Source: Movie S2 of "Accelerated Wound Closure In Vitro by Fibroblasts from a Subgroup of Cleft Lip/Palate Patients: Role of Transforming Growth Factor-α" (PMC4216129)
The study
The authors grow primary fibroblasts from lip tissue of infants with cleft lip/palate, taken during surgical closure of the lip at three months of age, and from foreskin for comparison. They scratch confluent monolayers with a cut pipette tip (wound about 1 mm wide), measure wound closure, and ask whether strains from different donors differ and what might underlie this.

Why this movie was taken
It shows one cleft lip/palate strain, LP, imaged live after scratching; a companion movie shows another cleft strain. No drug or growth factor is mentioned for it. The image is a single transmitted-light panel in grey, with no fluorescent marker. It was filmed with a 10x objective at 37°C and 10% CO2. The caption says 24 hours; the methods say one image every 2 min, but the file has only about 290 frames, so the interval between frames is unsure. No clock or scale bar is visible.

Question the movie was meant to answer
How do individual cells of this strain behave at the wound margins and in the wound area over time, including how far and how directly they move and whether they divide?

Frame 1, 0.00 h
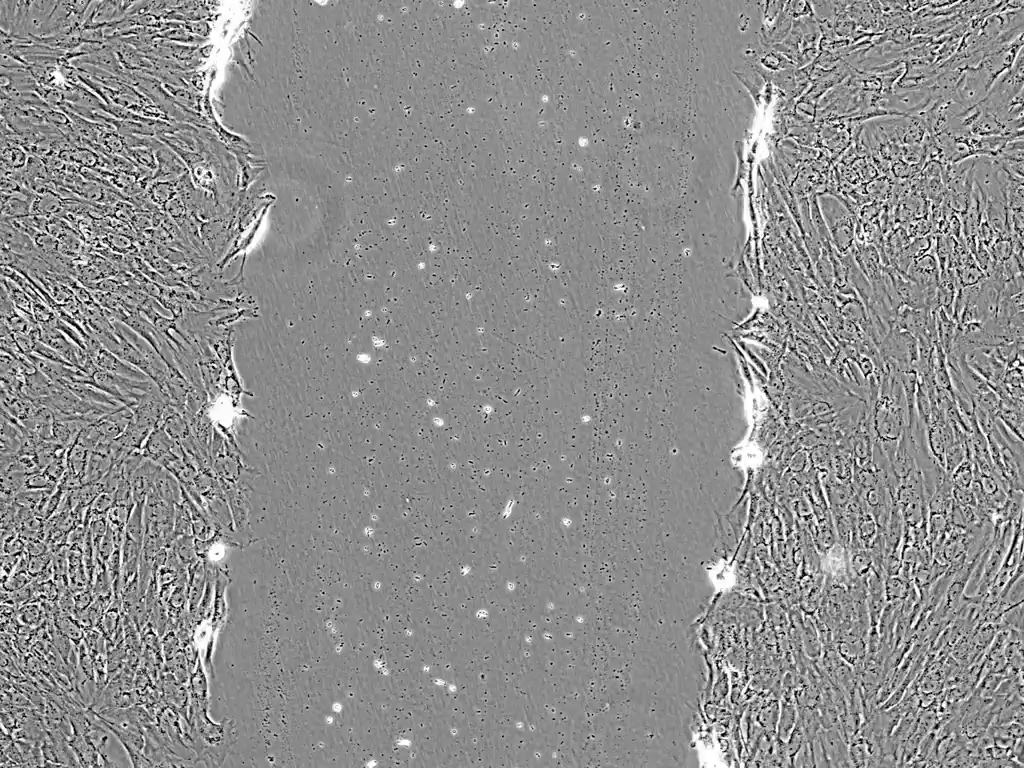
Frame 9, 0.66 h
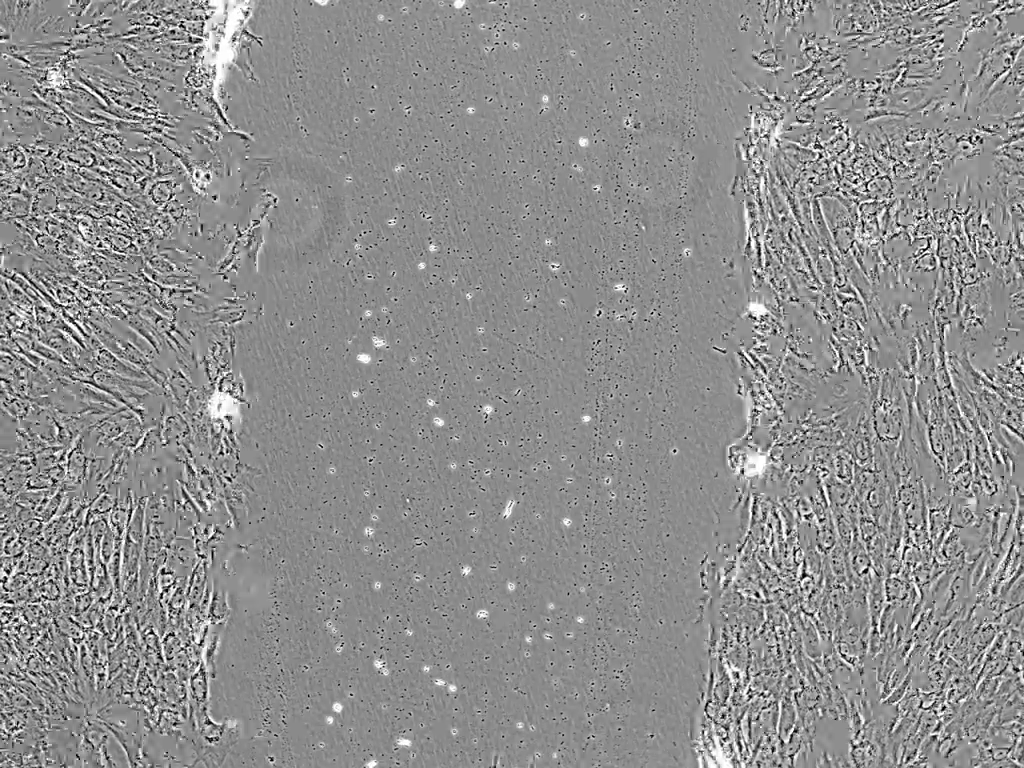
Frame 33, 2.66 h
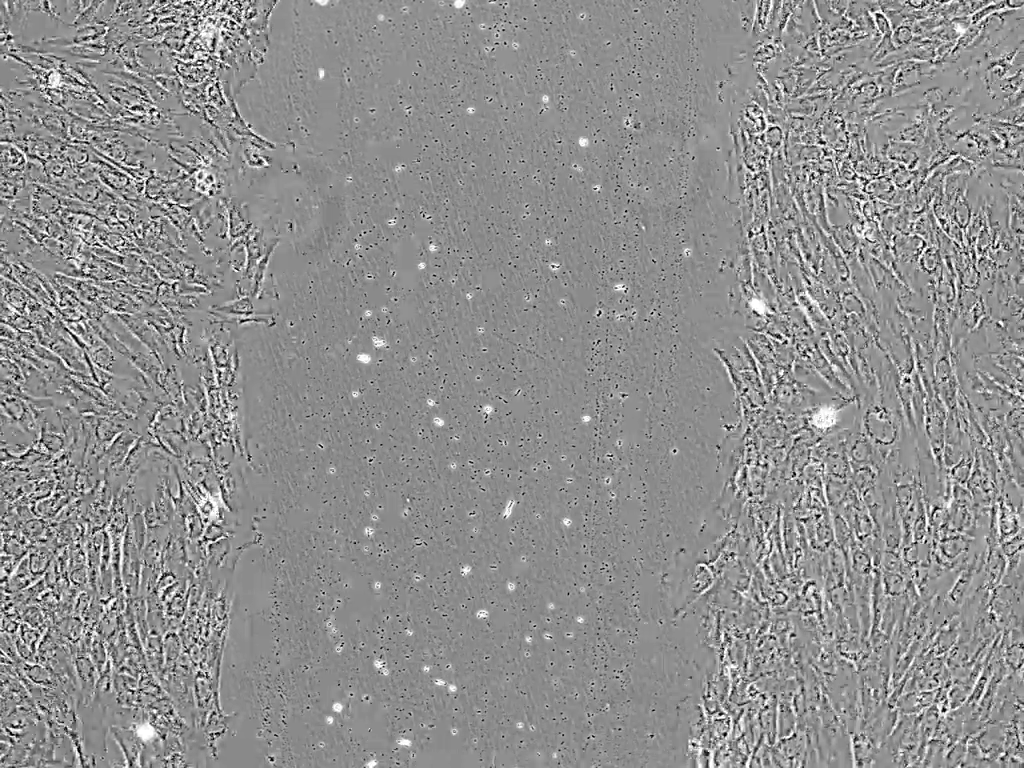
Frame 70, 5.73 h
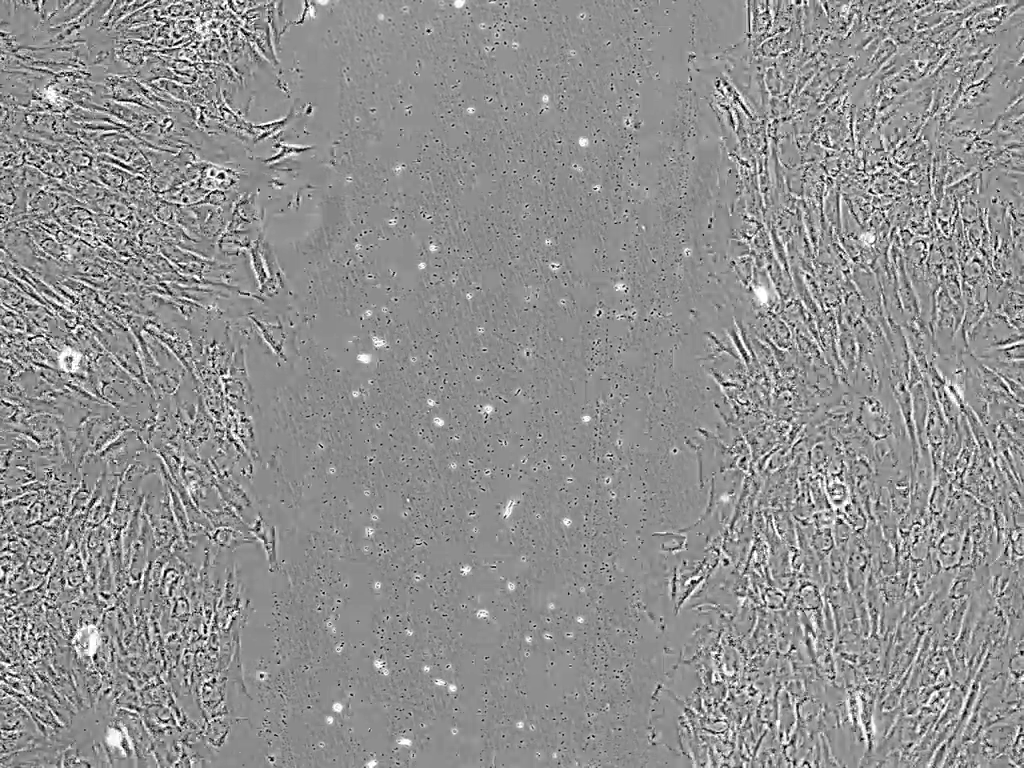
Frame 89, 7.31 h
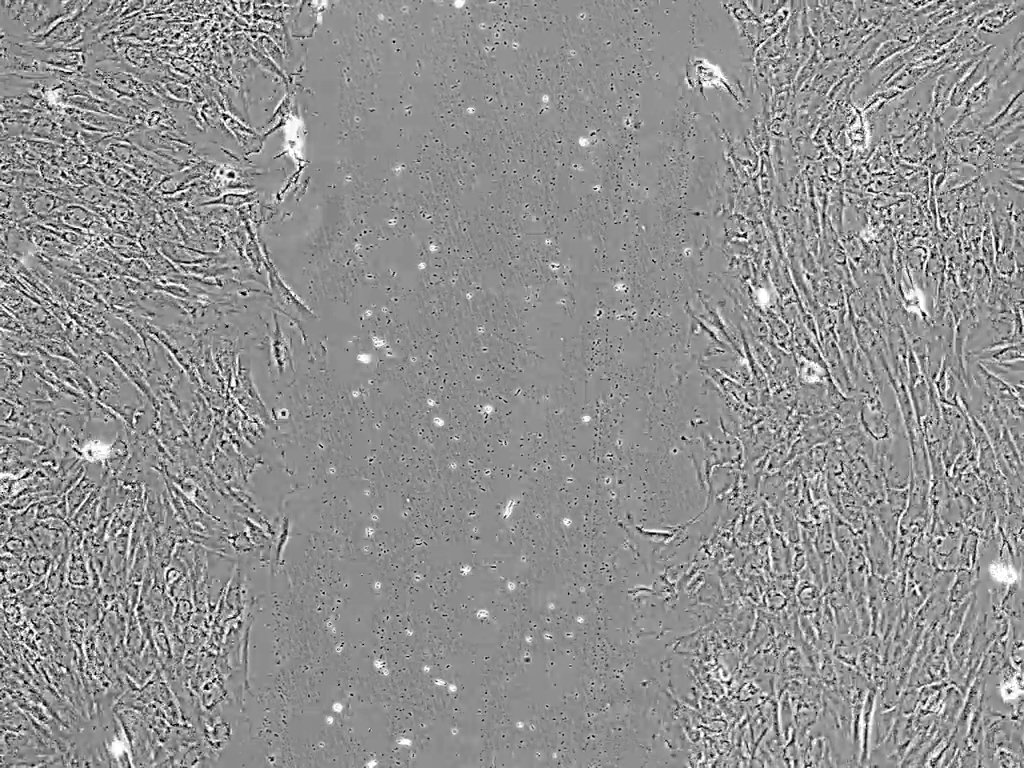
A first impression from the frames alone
Scraped area appears zoned, and the final borders lie near the limits of the debris-rich central zone. Frames: from the first frame, bright stuck particles lie mostly in the central part of the gap, while a strip beside each margin holds few or none. At 24 h most of the left and right borders sit roughly where the debris band begins; only a few leaders, notably near the top left, go well beyond. Inference: the strips may be where the torn sheet retracted and left its matrix on the dish, while the tip stripped the centre. Cells would then refill matrix-bearing strips readily and hesitate at bare plastic. If so, early closure measures recolonisation of old matrix, not invasion of a clean surface. The match could be coincidental in one field.

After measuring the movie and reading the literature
Wound debris is zoned; cells cross its limit
In one filmed scratch wound, bright debris is sparse beside both edges, but by 24 hours the cell fronts had passed its local limit in 17 of 20 stretches of margin, without a consistent slowdown there, so this movie gives no evidence that cells refill old matrix and halt at bare plastic.

What cannot be tested comes first. No movie labels matrix, and the only other movie has no debris zone, so where matrix survives the scratch is unknown and the border-debris match rests on one field.

A pipette tip dragged through a fibroblast layer may remove matrix as well as cells. The first reader proposed that debris-poor strips beside each margin are where the torn sheet retracted and left matrix, and that cells refill those strips and hesitate at the debris-rich, bare centre.

The zoning exists. With almost no drift, only 9% of 206 bright particles lie in the outer 30% of the gap. But the strips are not clean: 2,885 finer dark specks run in tracks parallel to the wound to about 20-50 px from each margin and are depleted much less (22%). Their direction suggests tip residue; that is inference.

The fronts do not generally end at that limit. I traced both borders after subtracting static background. Each advanced about 130 px. With limits smoothed along the wound, 20 of 20 measured bands were beyond the bright-particle limit at 24 h; with each band's own particles, 17 of 20. The three exceptions fall 17-30 px short, so the first reader's picture fits a minority of the margin. Median overshoot was 59 px left and 41 px right.

Hesitation is not consistent. The left front advances linearly overall. The right front slows in the last four hours, after crossing. Some measurements go against me: right speed falls from 4.3 to 2.6 px/h after the local limit, 8 of 10 left bands slow at 70 px, and 6 of 9 right bands slow at 110 px. Other offsets show no slowing, and band ratios scatter widely. Movie S1, with a nearly clean gap, also stalls in places (left, 8 of 11 band tests at 70-110 px), but its right side does not slow late, and cells bridging its gap leave few usable bands; it is a weak control. The likeness of final border and debris limit is largely shared tilt (right r 0.82 falls to 0.34). Substrate texture is equal in strips and centre.

All six figures were opened. Those with wounds (Figs 1, 4, 6) show no debris zone at their coarse scale, and the text read does not discuss one. That scratching can damage matrix is a standard caveat (PMC3857040).

I conclude that the debris zoning is real in this field and mundane. The claimed border match is contradicted in most bands, the halt is not shown, and the matrix explanation is untested. A mild, one-sided slowing is not excluded.

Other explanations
(1) Sheet retracted, left matrix in the strips, cells halt at bare plastic: about 5% as stated. For: rolled bright margins at frame 1 allow retraction before filming; scratching is known to damage matrix. Against: borders are past the local limit in 17 of 20 bands, no retraction filmed, no texture boundary. (2) Mild slowing, not a halt, on some property of the scuffed centre, chiefly on the right: about 12%. For: right slowing after the bright limit and at 110 px. Against: left front is linear overall; the slowing position differs between sides; S1 left and parts of S1 right stall without debris. (3) Late right slowing from local cell behaviour, such as border cells lying parallel to the wound: plausible, not measured. (4) Fronts cleared particles from the strips: rejected, since strips are poor at frame 1. (5) Detection loss near bright rolled margins: may remove a few px; does not explain a shortage tens of px wide where fine specks are detected.

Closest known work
Nearest: PMC3857040 (opened, passages), a review stating that scratching can damage the underlying matrix and that stencils give debris-free gaps. Same: the worry that a scratch alters the substrate. Differs: no zoned strips or border positions in the passages read. PMC12731330 (opened, passages): scratching may damage or remove matrix; same difference. PMC3986826 (opened, passages): ring assay spares matrix. PMC6718675 (opened, passages): magnetic scratch tool aiming at little debris. PMC3167843 (opened, passages): epithelial sheets retract after denudation and lysate inhibits motion; different cells, no residual-matrix strip. PMC4216129 (source, opened): does not raise it. Left as new: only the zoned debris in one field, which is of little consequence.

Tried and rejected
First edge script gave no output. A plain texture border was pulled inward by particles, so the early gap background was subtracted and bright particles masked. Rows y<150 excluded because a leader bridges the gap and clamps the border. Eulerian speed-by-distance bins are biased low beyond the limit because the movie ends. Row-based S1 ratios of 0.60-0.68 were contaminated by bridging cells; with bridged rows removed they do not hold as a uniform result, so I no longer use S1 as strong evidence. A 48-px-wide reading of limits was replaced by smoothed and own-band limits. Edge thresholds were checked by eye on overlays, not swept. Correlations over neighbouring rows are autocorrelated; no significance is claimed. No leader tracking; no micrometre scale assumed.

